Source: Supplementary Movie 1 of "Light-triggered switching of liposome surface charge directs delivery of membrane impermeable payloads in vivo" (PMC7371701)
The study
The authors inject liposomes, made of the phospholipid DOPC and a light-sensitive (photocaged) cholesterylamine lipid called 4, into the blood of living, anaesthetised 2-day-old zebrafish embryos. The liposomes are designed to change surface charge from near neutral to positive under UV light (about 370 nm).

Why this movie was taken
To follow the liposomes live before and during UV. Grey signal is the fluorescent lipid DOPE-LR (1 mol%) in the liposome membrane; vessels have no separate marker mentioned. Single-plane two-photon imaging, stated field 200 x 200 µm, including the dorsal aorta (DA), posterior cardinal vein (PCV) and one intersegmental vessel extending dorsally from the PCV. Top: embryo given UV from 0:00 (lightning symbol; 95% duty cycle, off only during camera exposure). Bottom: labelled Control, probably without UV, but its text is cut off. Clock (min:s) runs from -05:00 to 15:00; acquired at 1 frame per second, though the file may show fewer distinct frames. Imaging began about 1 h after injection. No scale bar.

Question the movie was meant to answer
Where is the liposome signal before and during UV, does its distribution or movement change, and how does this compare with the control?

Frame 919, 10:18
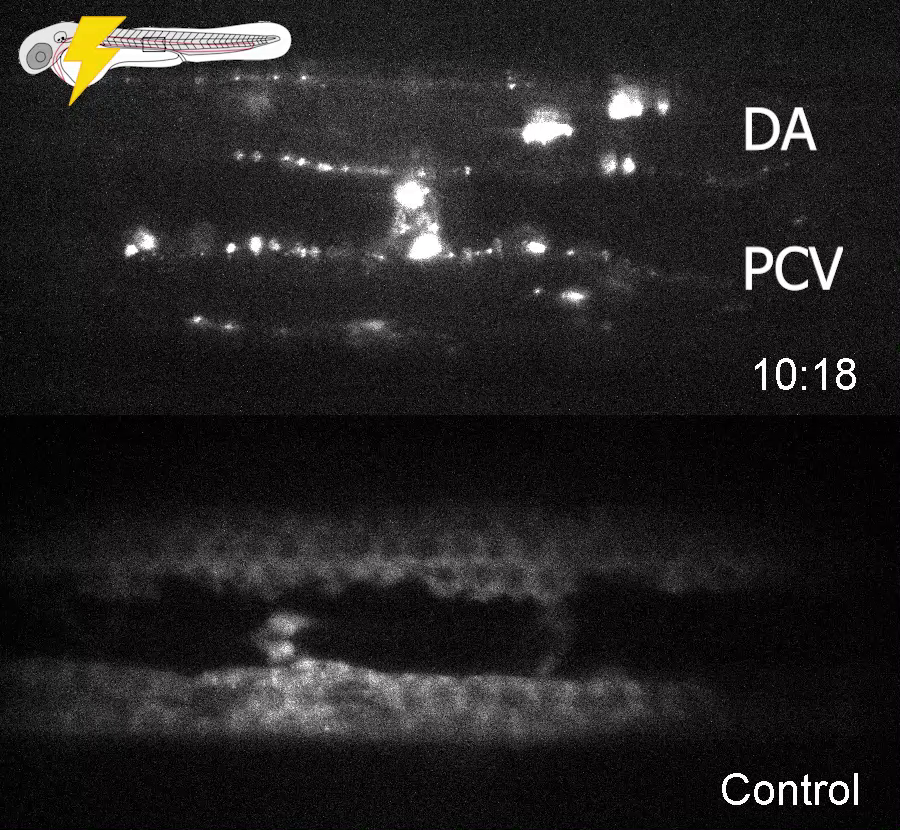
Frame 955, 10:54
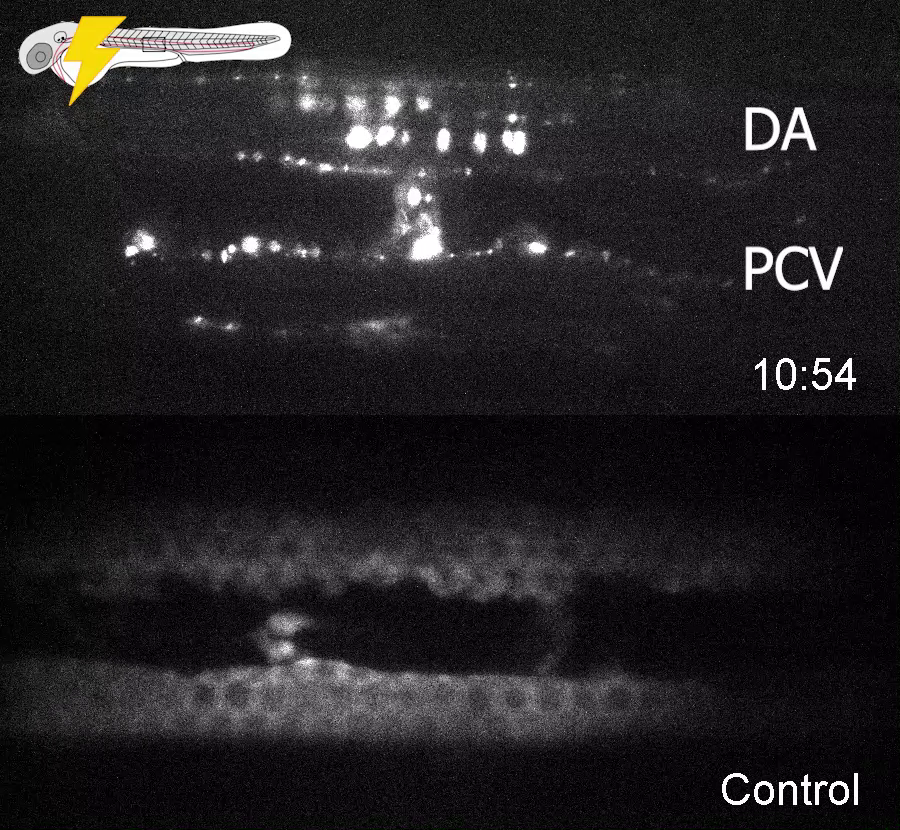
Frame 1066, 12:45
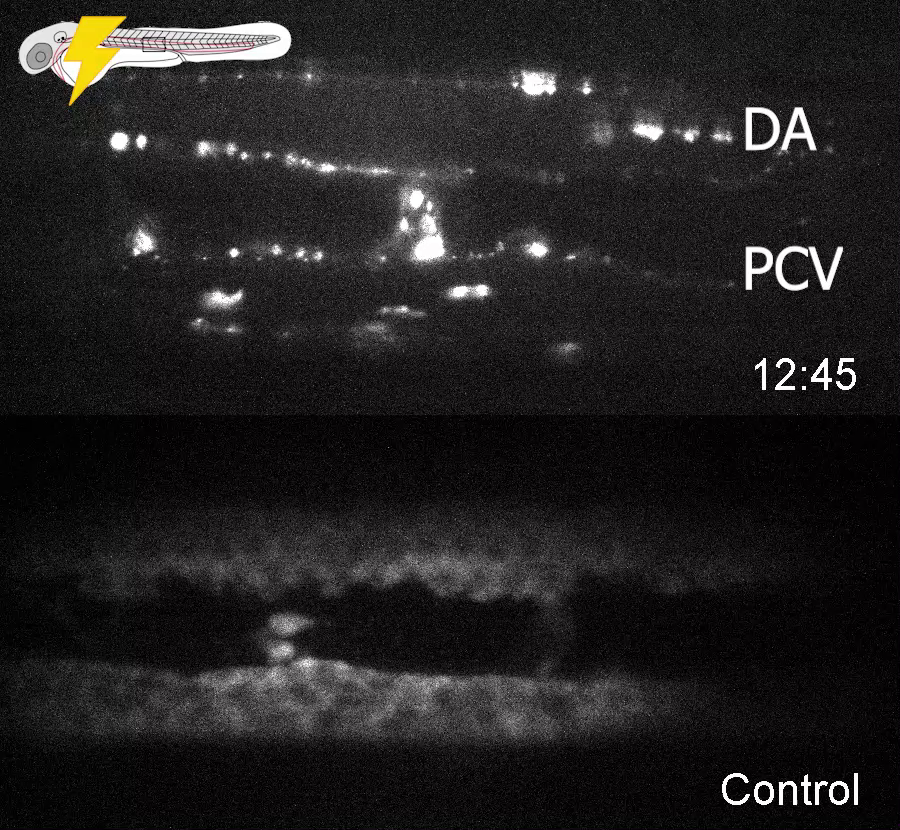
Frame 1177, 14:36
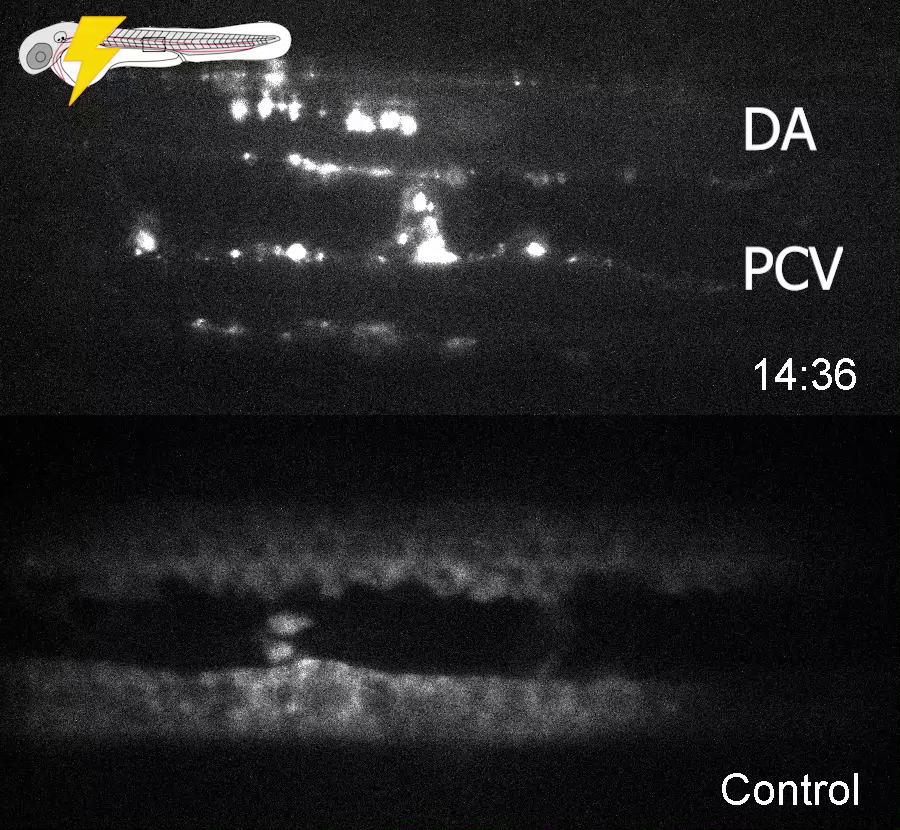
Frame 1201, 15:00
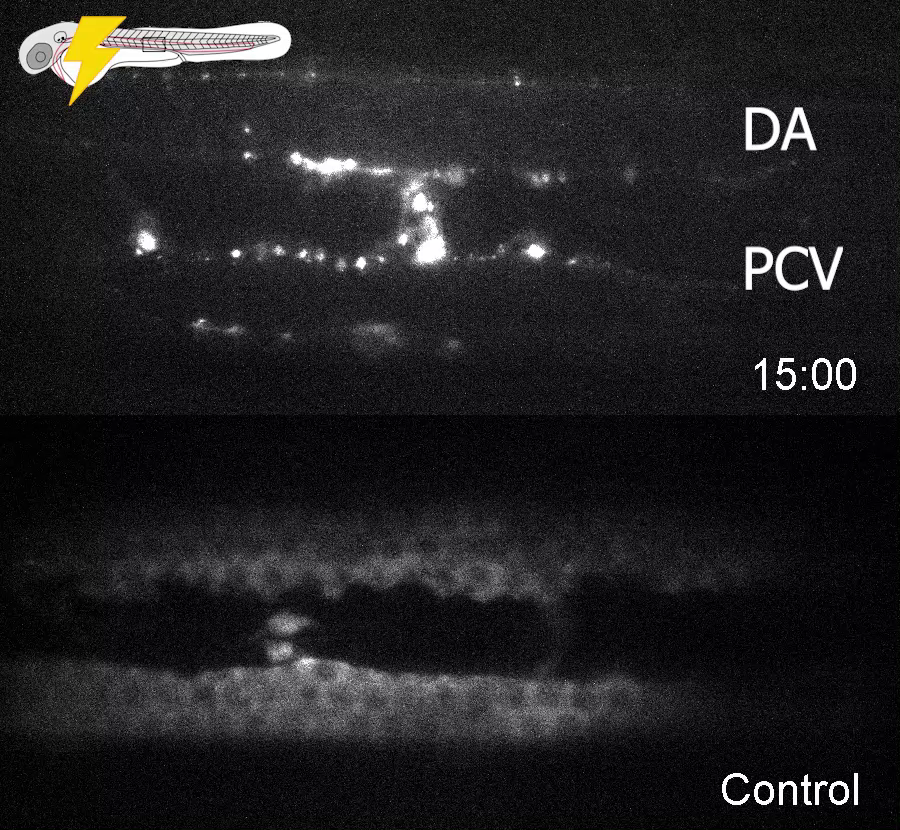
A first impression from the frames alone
Dim, rounded, cell-sized bodies appear late at the aortic floor and stay in place. Seen: from about 12:09 faint rounded bodies show on this stretch of aortic wall, and from about 13:18 at least one beside the connecting vessel and a pair farther tailward keep their positions to 15:00. They are larger, softer and dimmer than the sharp beads, and the notes do not describe them. Established: at about 2 days the aortic floor contains hemogenic endothelium that rounds up and emerges as blood stem cells, and macrophages patrol the space beneath it. Inference: these could be endothelial or emerging blood cells gradually filling with internalised DOPE-LR, macrophages taking up cargo, or labelled blood cells stuck at the wall. The first would mean cationic liposomes load the stem-cell-forming wall. Out-of-focus deposits are the plain alternative.

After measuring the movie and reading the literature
Late soft aortic spots: probably ordinary liposome deposits
In one UV-treated fish embryo, four small soft fluorescent bodies brighten late on the floor of the aorta and stay put; three of the four are too small to be whole cells, and nothing shows that they are cells rather than the liposome deposits that form on every vessel wall.

Once their charge turns positive under UV, these liposomes stick to vessel walls and clump in the blood. The finding proposed that late, dim, cell-sized bodies on the aortic floor might be blood-forming wall cells, or macrophages, filling with liposome lipid.

What cannot be tested here comes first. There is no cell marker and one optical plane, so cell identity and depth are open. And the simple alternative, beads drifting into focus, did not pass its own test: of 57 tracked wall spots, 13 narrowed by more than a quarter, yet 12 of those 13 kept or lost total signal. I therefore do not claim that focus drift is the cause.

What is seen: four bodies in one embryo brighten late and hold position relative to drifting tissue. One rises from nothing around frame 1040 over about a minute; the pair began earlier than reported, by frame 890-950. None appear in the control panel or clearly in Movie 2.

Three of the four are about 2-3 µm wide, too small to be whole cells; the fourth is about 4 µm, and a different fit gives up to 3.4 µm. The larger ones are lumpy. Softness is common: 37 of 52 wall spots are that broad at the end, 27 of them elsewhere, and 11 of 37 initially soft spots become sharp. Against my reading, spots that are both soft and newly bright number only four, and three lie on the aortic floor; two of the bodies also brighten without changing width.

The tailward group roughly doubles in the last minute as clusters pass, which fits added aggregate (inferred). A sharp neighbour fades as the single body rises, which hints at depth change, in one case. The authors' z-stack projection after UV shows a bright irregular cluster at the pair's site and spots near the single body and the vanished neighbour, matched by eye and perhaps taken later. At about 10 µm that cluster could sit on, or in, a cell.

The paper reports immobile puncta on all walls and shows these bodies unmarked in Fig. 5d; Figs 4, 6 and 7 do not single them out. Of the papers opened, none shows particle uptake by the blood-forming aortic floor.

Best reading: ordinary wall deposits, about 75%, with mechanism of the late brightening unsettled. Phagocyte uptake is possible; loading of blood-forming cells has no direct support. Side result: the honeycomb in this movie is fixed multifocal illumination, not packed red cells.

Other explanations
1. Pure focus drift of existing beads: possible contributor; weakened by 12 of 13 narrowing spots not gaining signal and by constant width of B630/B562.
2. Macrophage or other phagocyte gathering deposits, about 13%, mainly B455 and the pair. For: growth; projected cluster about 10 µm across; macrophage uptake shown in the paper, mainly in the CHT. Against: no movement beyond tissue drift. Untested: no marker.
3. Hemogenic endothelium or emerging blood cells filling with lipid, about 6%. For: right wall and age; late soft spots 3 of 4 on the floor. Against: 3 of 4 below cell size, one similar spot on the vein floor, B630 up within about a minute, no cell outline. Untested: no marker.
4. Blood cells stuck to the wall, about 4%: against, size and gradual rise.
5. Illumination pattern or display artefact, about 2%: pattern real but too weak.

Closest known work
PMC7371701 (opened; nearest, the source): same embryo; wall puncta, aggregates, macrophage uptake. Left over: only that four dim, soft spots brighten late on the aortic floor.
PMC9461706 (opened, passages): lipid nanoparticles taken up by scavenging endothelium and macrophages of PCV/CHT/CV; no aortic-floor uptake in the passages read.
PMC9665412 (opened, passages): supramolecular particles on caudal-vein endothelium via Stabilin-2; no aortic-floor bodies in the passages read.
PMC11136496 (opened, passages): cells emerging from the aortic floor at ~55 hpf over tens of minutes to hours; no particle uptake in the passages read.
Searches for particle loading of hemogenic endothelium found nothing relevant.

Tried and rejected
Dark discs as red-cell rulers: rejected, the honeycomb is fixed illumination. Whole-panel registration appeared to lock to zero after frame 1050; replaced by regional drift. Early fits of B544 and B630 (before ~1054) were too weak or wide. The x=467 fit at frame 1021 latched onto a neighbour. First version of the all-spot tracking returned nothing and was rerun; in a check several backward tracks jump to neighbours, so individual backward values are rough. My earlier 'out of focus' headline, based on 2 hand-picked beads, was withdrawn after a check. Control increases in a check are edge/lumen changes plus one speck.

